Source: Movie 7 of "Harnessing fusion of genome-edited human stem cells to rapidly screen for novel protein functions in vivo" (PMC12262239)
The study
The authors fuse genome-edited human cells to combine fluorescent tags, screen endocytic and actin proteins against organelle markers, and follow up in unfused human induced pluripotent stem cells (hiPSCs).

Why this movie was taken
It is part of the live follow-up on endocytic proteins and lysosomes. The hiPSCs carry Dnm2-GFP (dynamin2, a vesicle-scission GTPase) and AP2-RFP (an endocytic adaptor complex) at their own genes. The caption also lists ArpC3-HaloTag, but no panel shows it. Cells were loaded with 10 kDa Dextran Cascade Blue, which accumulates in lysosomes; the caption mentions no starvation. Panels, left to right: Dnm2-GFP, AP2-RFP, Dextran-CB (each in grey), and merge (green, magenta, blue). Imaged by Nikon NSPARC confocal as z-stacks, about one every 3 s; whether a single slice or a projection is shown is not stated. Printed clock 00:00 to 02:08 (read as min:s); labelled playback 5 frames/s. Scale bar 1 µm.

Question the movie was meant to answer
How do the AP2 and Dnm2 signals behave over time at and around the dextran-labelled lysosome?

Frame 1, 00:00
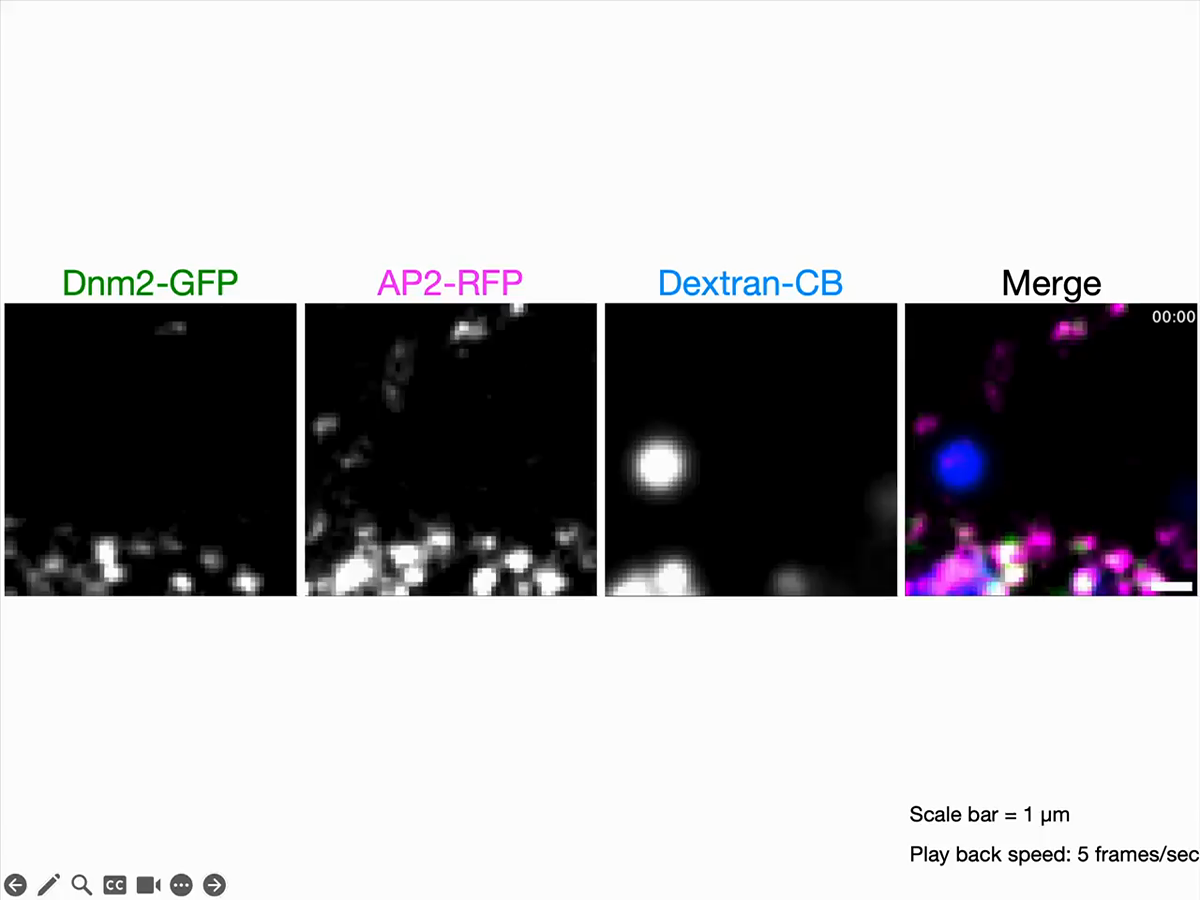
These hiPSCs carry two parts of the clathrin machinery tagged at their own genes, so the signals report protein made from the native loci. At the plasma membrane, AP2 binds PI(4,5)P2 and cargo and recruits clathrin to build a coated pit; dynamin2 then assembles around the pit's neck and uses GTP to help cut the vesicle free. In other cells, AP2, clathrin and dynamin2 also act on lysosomes, notably when starved cells bud and cut tubules from autolysosomes to regenerate lysosomes. No starvation is mentioned here, so the movie asks whether these proteins visit lysosomes under ordinary conditions, and in what order.

At the start, one round, dextran-filled lysosome about 1 µm across stands apart from a crowded zone of AP2 and Dnm2 puncta. Many of those puncta carry both proteins, as expected of coated pits or vesicles nearing scission, and some overlap other dextran-filled compartments. The isolated lysosome has only a faint AP2 patch over it and no detectable Dnm2, so it shows no sign of a scission site yet. Separate AP2 spots lie nearby, with a weak, elongated AP2 structure farther off. The patch could be adaptor on the lysosomal membrane or a coated structure just above or below it; whether it stays with the lysosome will help decide.

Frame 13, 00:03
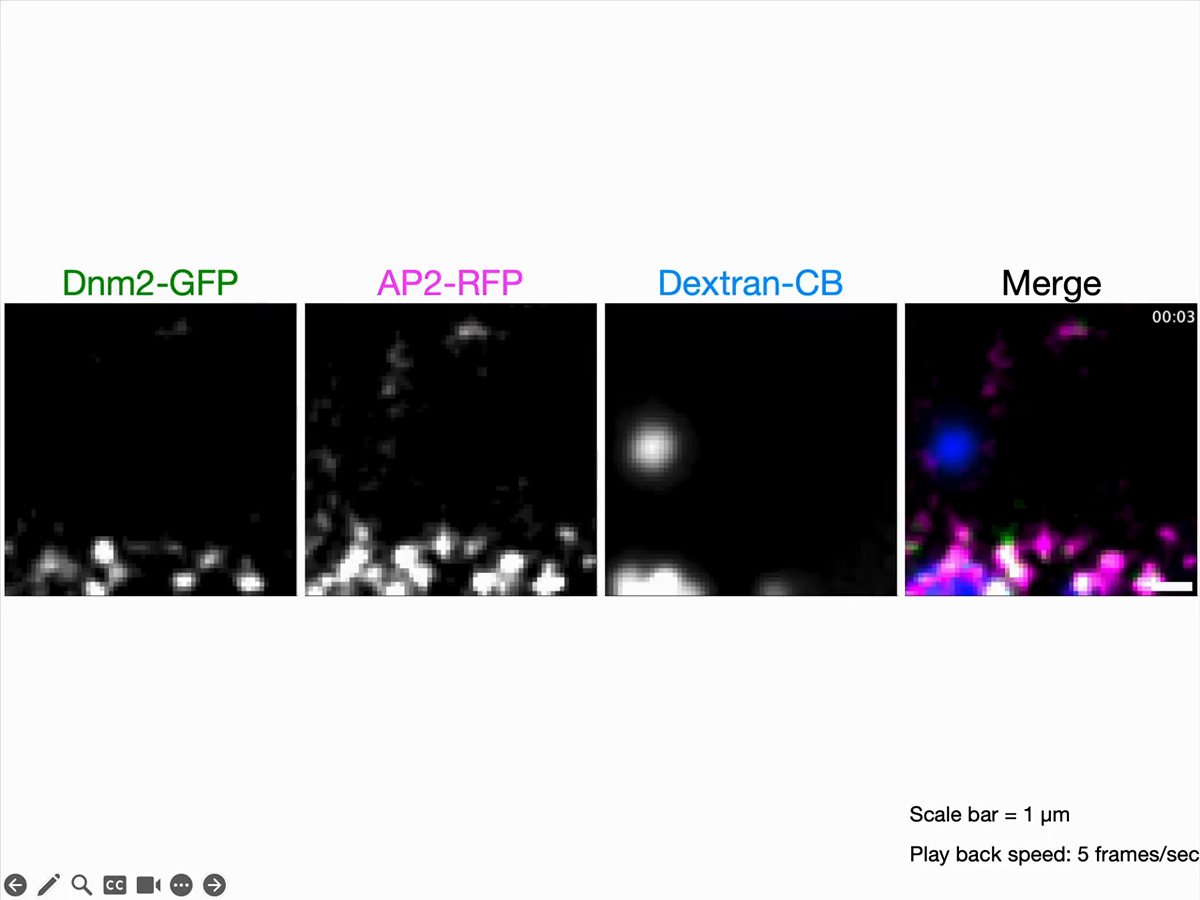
The isolated lysosome is on the move, and AP2 has not settled on it. The organelle travels roughly 0.4 µm away from the crowded puncta in about 3 s, mostly late in the interval. That is consistent with a short motor-driven step or passive jostling, and one displacement cannot tell them apart. Its dextran signal dims without a visible tubule or daughter vesicle, while the neighbouring dextran-filled compartments stay bright. Drift out of focus is therefore more likely than loss of cargo or general bleaching.

The AP2 patch noted at the start does not persist, and only faint specks come and go at the lysosome's edge. This weakens the idea of a stable adaptor coat, though brief contacts remain possible. Dnm2 is still undetectable there, so nothing suggests scission. By contrast, many bright AP2 and Dnm2 puncta hold their places, as expected of coated pits, which typically last tens of seconds or longer in other cells.

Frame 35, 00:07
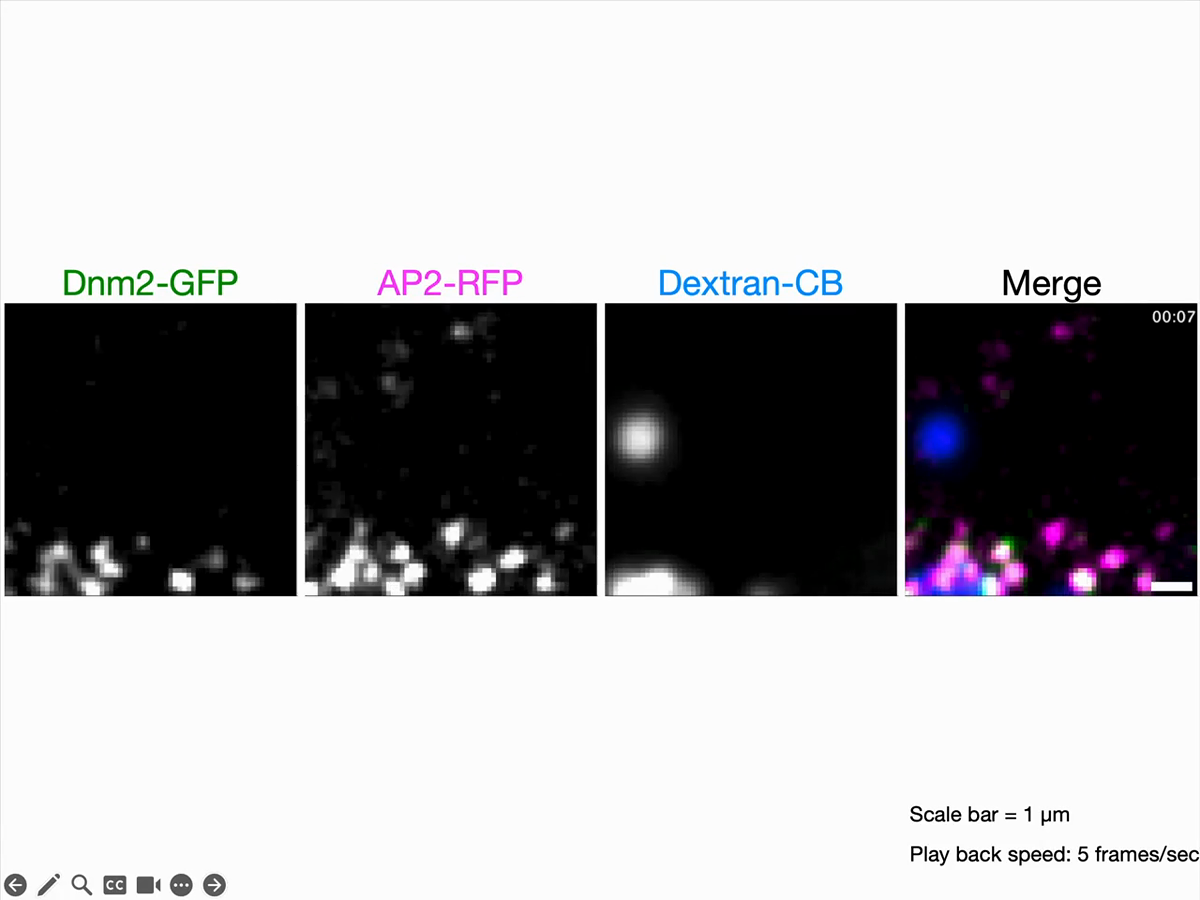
The lysosome pauses and then hops, still without recruiting a lasting coat. It stays nearly in place for most of the interval, then shifts about 0.3 µm in the last second or so. Two pause-and-step episodes fit intermittent motor pulling or a loose tether being released, though jostling by the cytoplasm could do the same. It stays round, and its dextran signal does not keep falling, which further argues against cargo loss.

Weak AP2 about 1.5 µm or more from the lysosome's centre, and so beyond contact, is more changeable. It briefly forms a thin, curved string, then resolves into two puncta by 00:06 and dims. These may be small AP2-bearing carriers or membrane passing through focus; a separate speck at the lysosome's edge near 00:05 is gone soon after, so it is at most a passing contact. Farther away, the elongated AP2 structure, which carried a trace of Dnm2 at 00:03, is now a compact spot without detectable Dnm2. That could reflect scission or just movement out of focus. Dnm2 remains undetectable at the lysosome.

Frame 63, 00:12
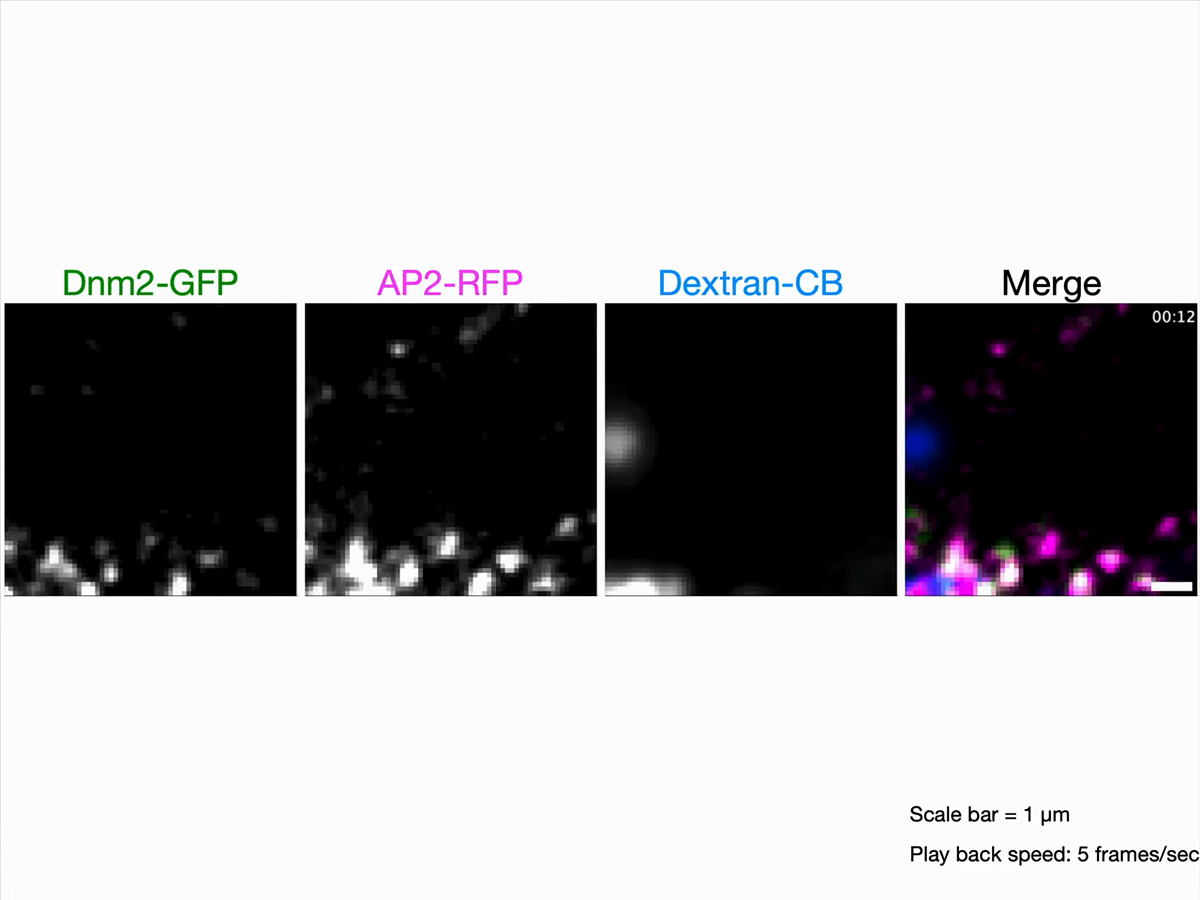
The lysosome repeats its pause-and-step pattern, again without gathering AP2 or Dnm2. It stays almost still for about 4 s, then moves roughly 0.4 µm in the last second, in much the same direction as before. A third step like this makes intermittent motor pulling somewhat more likely than random jostling. Its dextran dims, recovers and dims again; a lysosome could not refill that fast, so movement through focus is the likely cause. A faint AP2 speck over it near 00:08 soon disappears, so this is another brief overlap at most. The lysosome is now partly cut off by the field edge, hiding contacts on its far side.

The two AP2 puncta that formed by 00:06, about 2 and 3 µm from the lysosome, stay visible for most of this interval and do not follow its last step, so they are separate structures. The farther-out one keeps its place and remains bright, as expected of a growing coated pit, with at most a trace of Dnm2. The more distant AP2 structure is elongated again, with a trace of Dnm2 beside it, which favours a focus change over scission at 00:07.

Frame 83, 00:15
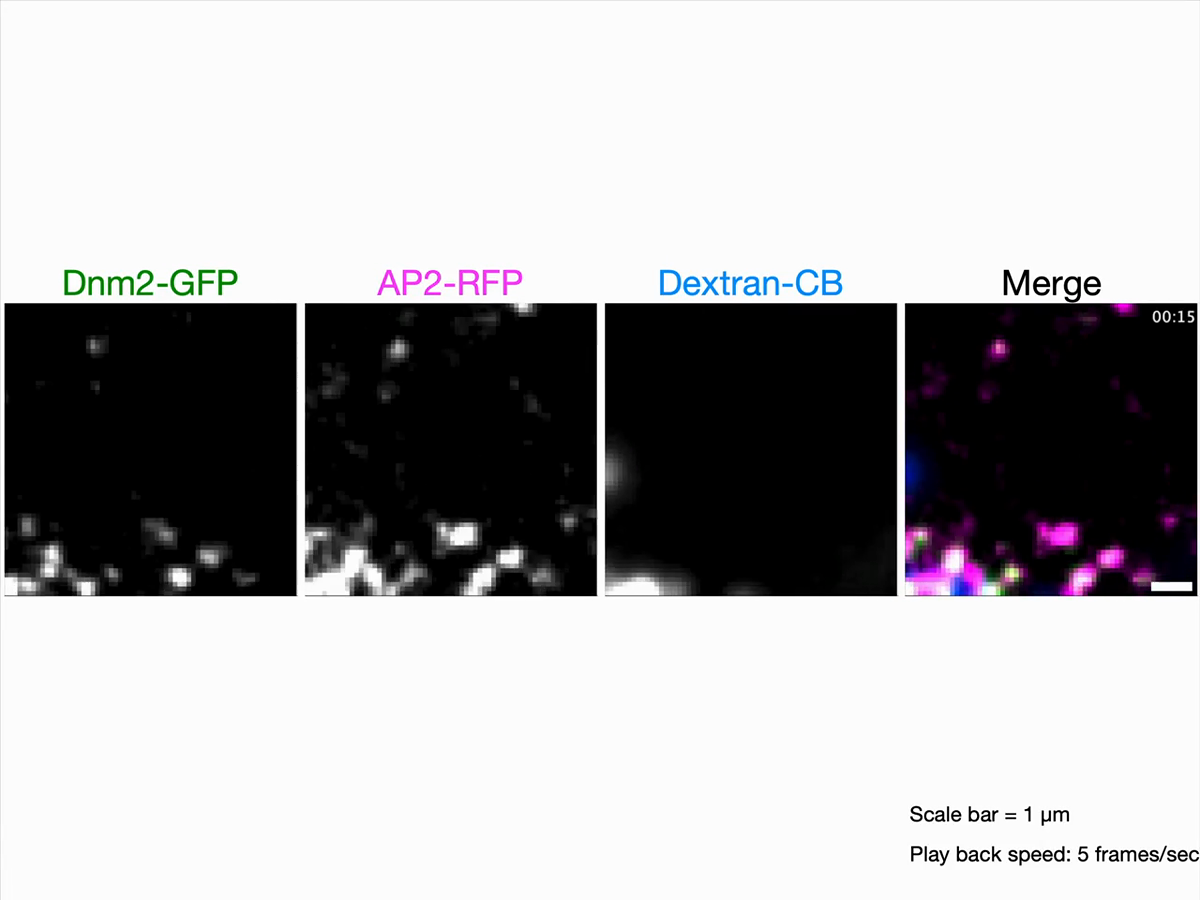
The lysosome now changes course, still without visible AP2 or Dnm2 on the part we can see. After holding nearly still for about a second, it slides roughly 0.7 µm back toward the crowded puncta, mostly between 00:13 and 00:15. This reversal weakens the case I made for one-way motor pulling; opposing motors, a recoiling tether or cytoplasmic jostling would all fit. Its falling dextran signal says little about cargo, because more of it has slipped past the field edge.

Dnm2 instead joins one of the two AP2 puncta I have been following, about 3 µm from the lysosome. AP2 has been at this fixed spot since about 00:05, with Dnm2 at most a trace; at 00:15 Dnm2 rises several-fold while AP2 stays bright. The timing is read against the merge, because the Dnm2 panel runs two images ahead of the others. AP2 first and Dnm2 about 10 s later is the order expected of a maturing coated pit, although no scission is visible. Among the crowded puncta, one carrying both proteins dims in both by 00:15, consistent with a coat disassembling or a vesicle leaving focus.

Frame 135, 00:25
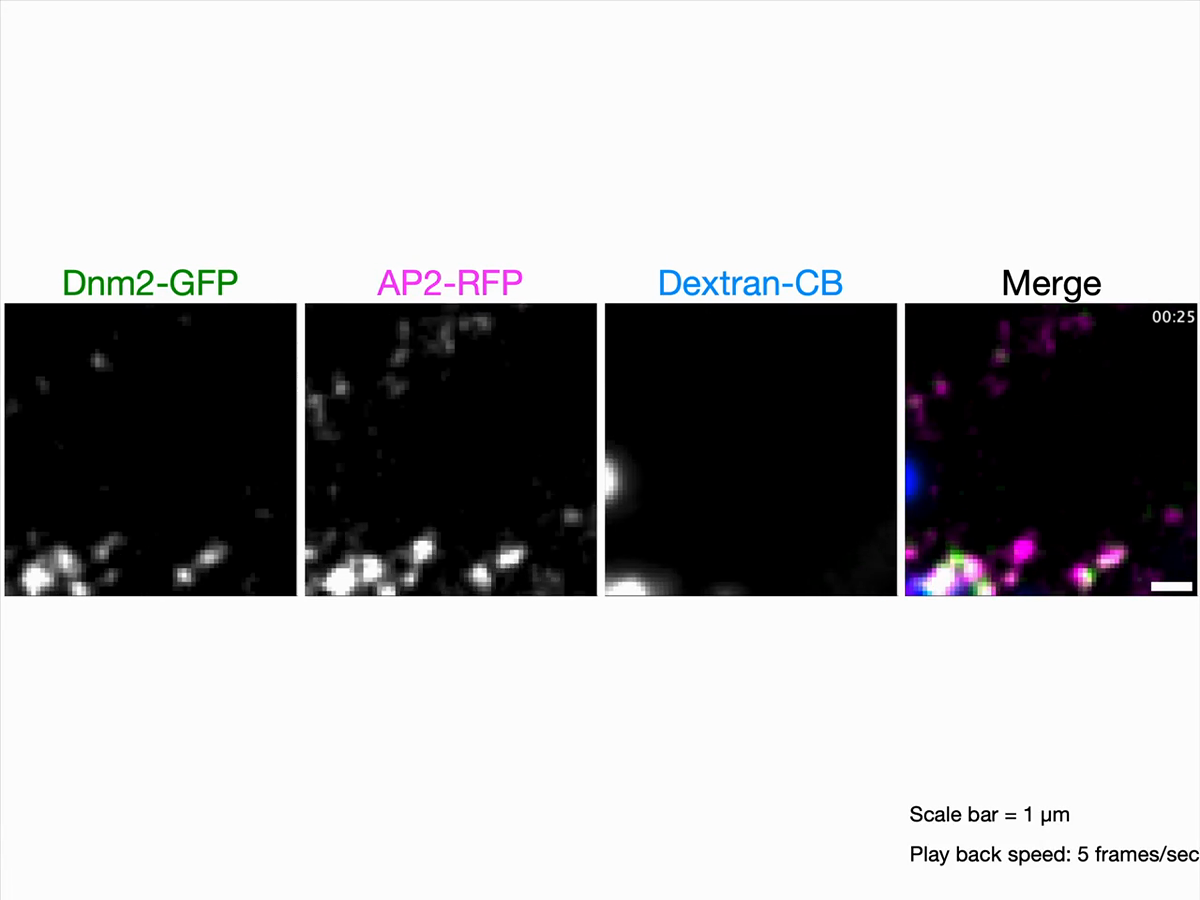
The edge lysosome now jitters in place while a second dextran-filled compartment makes a fast, one-way run. The lysosome comes further into view by 00:20, then partly slips out again with little net travel. Its dextran brightens on return, so the dimming at 00:15 was not cargo loss. A faint AP2 speck overlaps it near 00:18 but is gone by 00:20, and Dnm2 does not gather on the visible part.

The second compartment, small and dim, enters from one field border at 00:16, passes about 0.6 µm from the isolated AP2/Dnm2 punctum at 00:17 and reaches another border by 00:20, covering about 3 µm. That directed travel fits microtubule motors. The punctum stays behind, so the two were probably passing neighbours, not joined.

That punctum keeps its Dnm2 alongside AP2 until about 00:20, after which both weaken, AP2 somewhat more. Defocus or a coat losing material would both dim the two proteins, so this does not show AP2 leaving before Dnm2, and no scission is seen. Its fixed position and lifetime of at least 20 s fit a coated pit.

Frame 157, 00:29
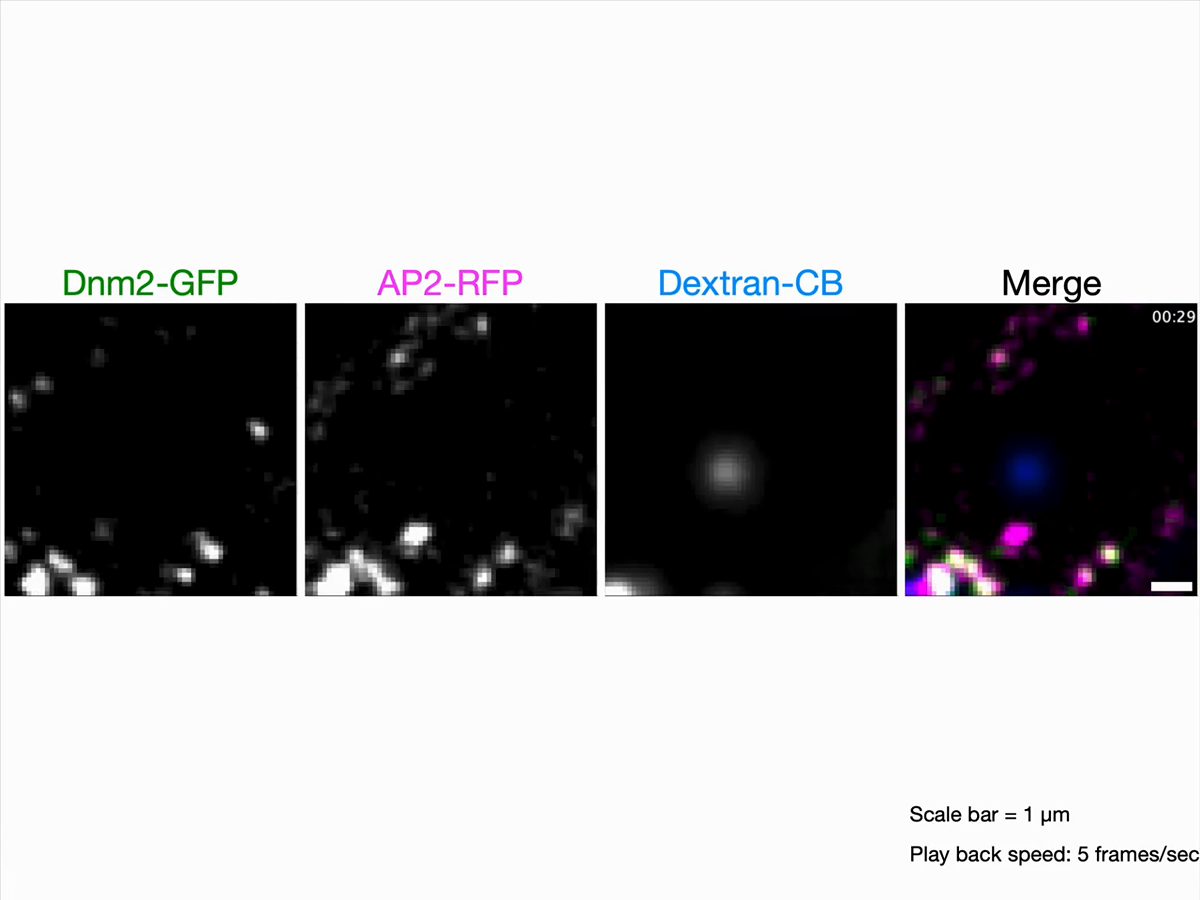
The lysosome breaks out of its jitter and makes a fast inward run, coming back into full view about 3 µm from where it sat at the field edge. It moves little at first, then accelerates after 00:26, covering about 2.5 µm in 3 s of printed clock. That is nearly 1 µm/s, or about a third of that if the one image per clock second really comes every 3 s. Either way, a sustained directed run strongly suggests microtubule motors, rather than the cytoplasmic jostling that could explain its earlier steps. It remains round as its dextran dims and spreads, with no tubule or fragment visible, so defocus or motion blur is likelier than cargo loss.

A faint AP2 speck marks its trailing edge at 00:28 but is not evident by 00:29, and Dnm2 does not join it. A strong AP2 punctum lies about 1.5 µm away, too far to count as contact; weak Dnm2 is on it around 00:27 and mostly gone by 00:29.

At the isolated AP2/Dnm2 punctum, both proteins brighten at 00:26, dip together and recover together by 00:29. Such matched changes point to the site bobbing through focus, not to one protein leaving the coat before the other.

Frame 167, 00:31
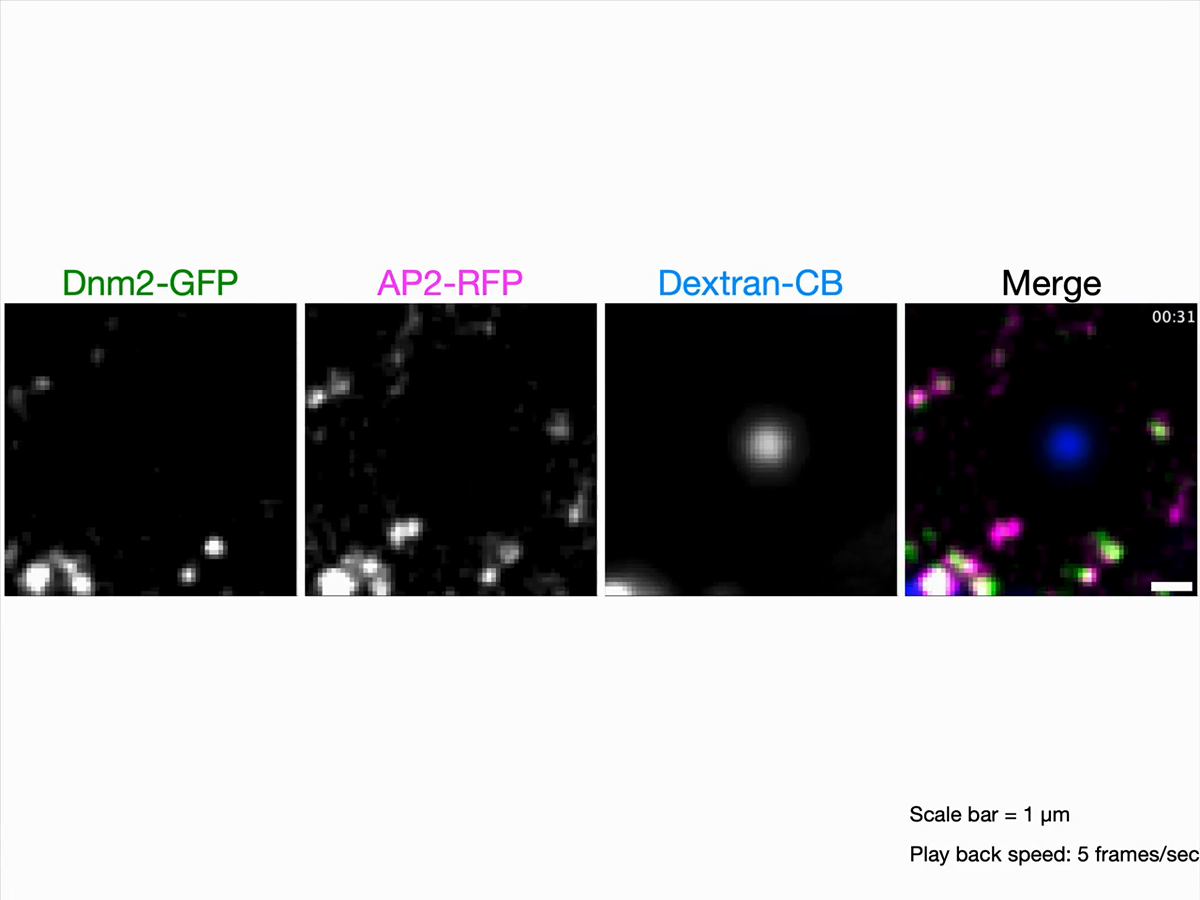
The lysosome keeps travelling, now clear of any visible AP2 or Dnm2. It covers about 1.2 µm in two steps along a nearly straight line, the second somewhat shorter, which adds support for motor-driven transport along a track. Its dextran becomes bright and compact again, so the dimming at 00:29 was focus or motion blur rather than lost cargo. Transport here evidently does not require a detectable endocytic coat on the organelle.

The strong AP2 punctum stays behind, now about 2.5 µm away, and stretches into two lobes, one with weak Dnm2. It could be two neighbouring coats coming into view or one carrier changing shape; nothing shows it dividing.

Near the opposite side of the field, about 2.3 µm from the lysosome, a punctum carrying strong Dnm2 and AP2 appears at 00:31, where neither was evident at 00:30. Arriving with both proteins already present, it looks more like a mobile carrier or a structure entering focus than a coat assembling in place.

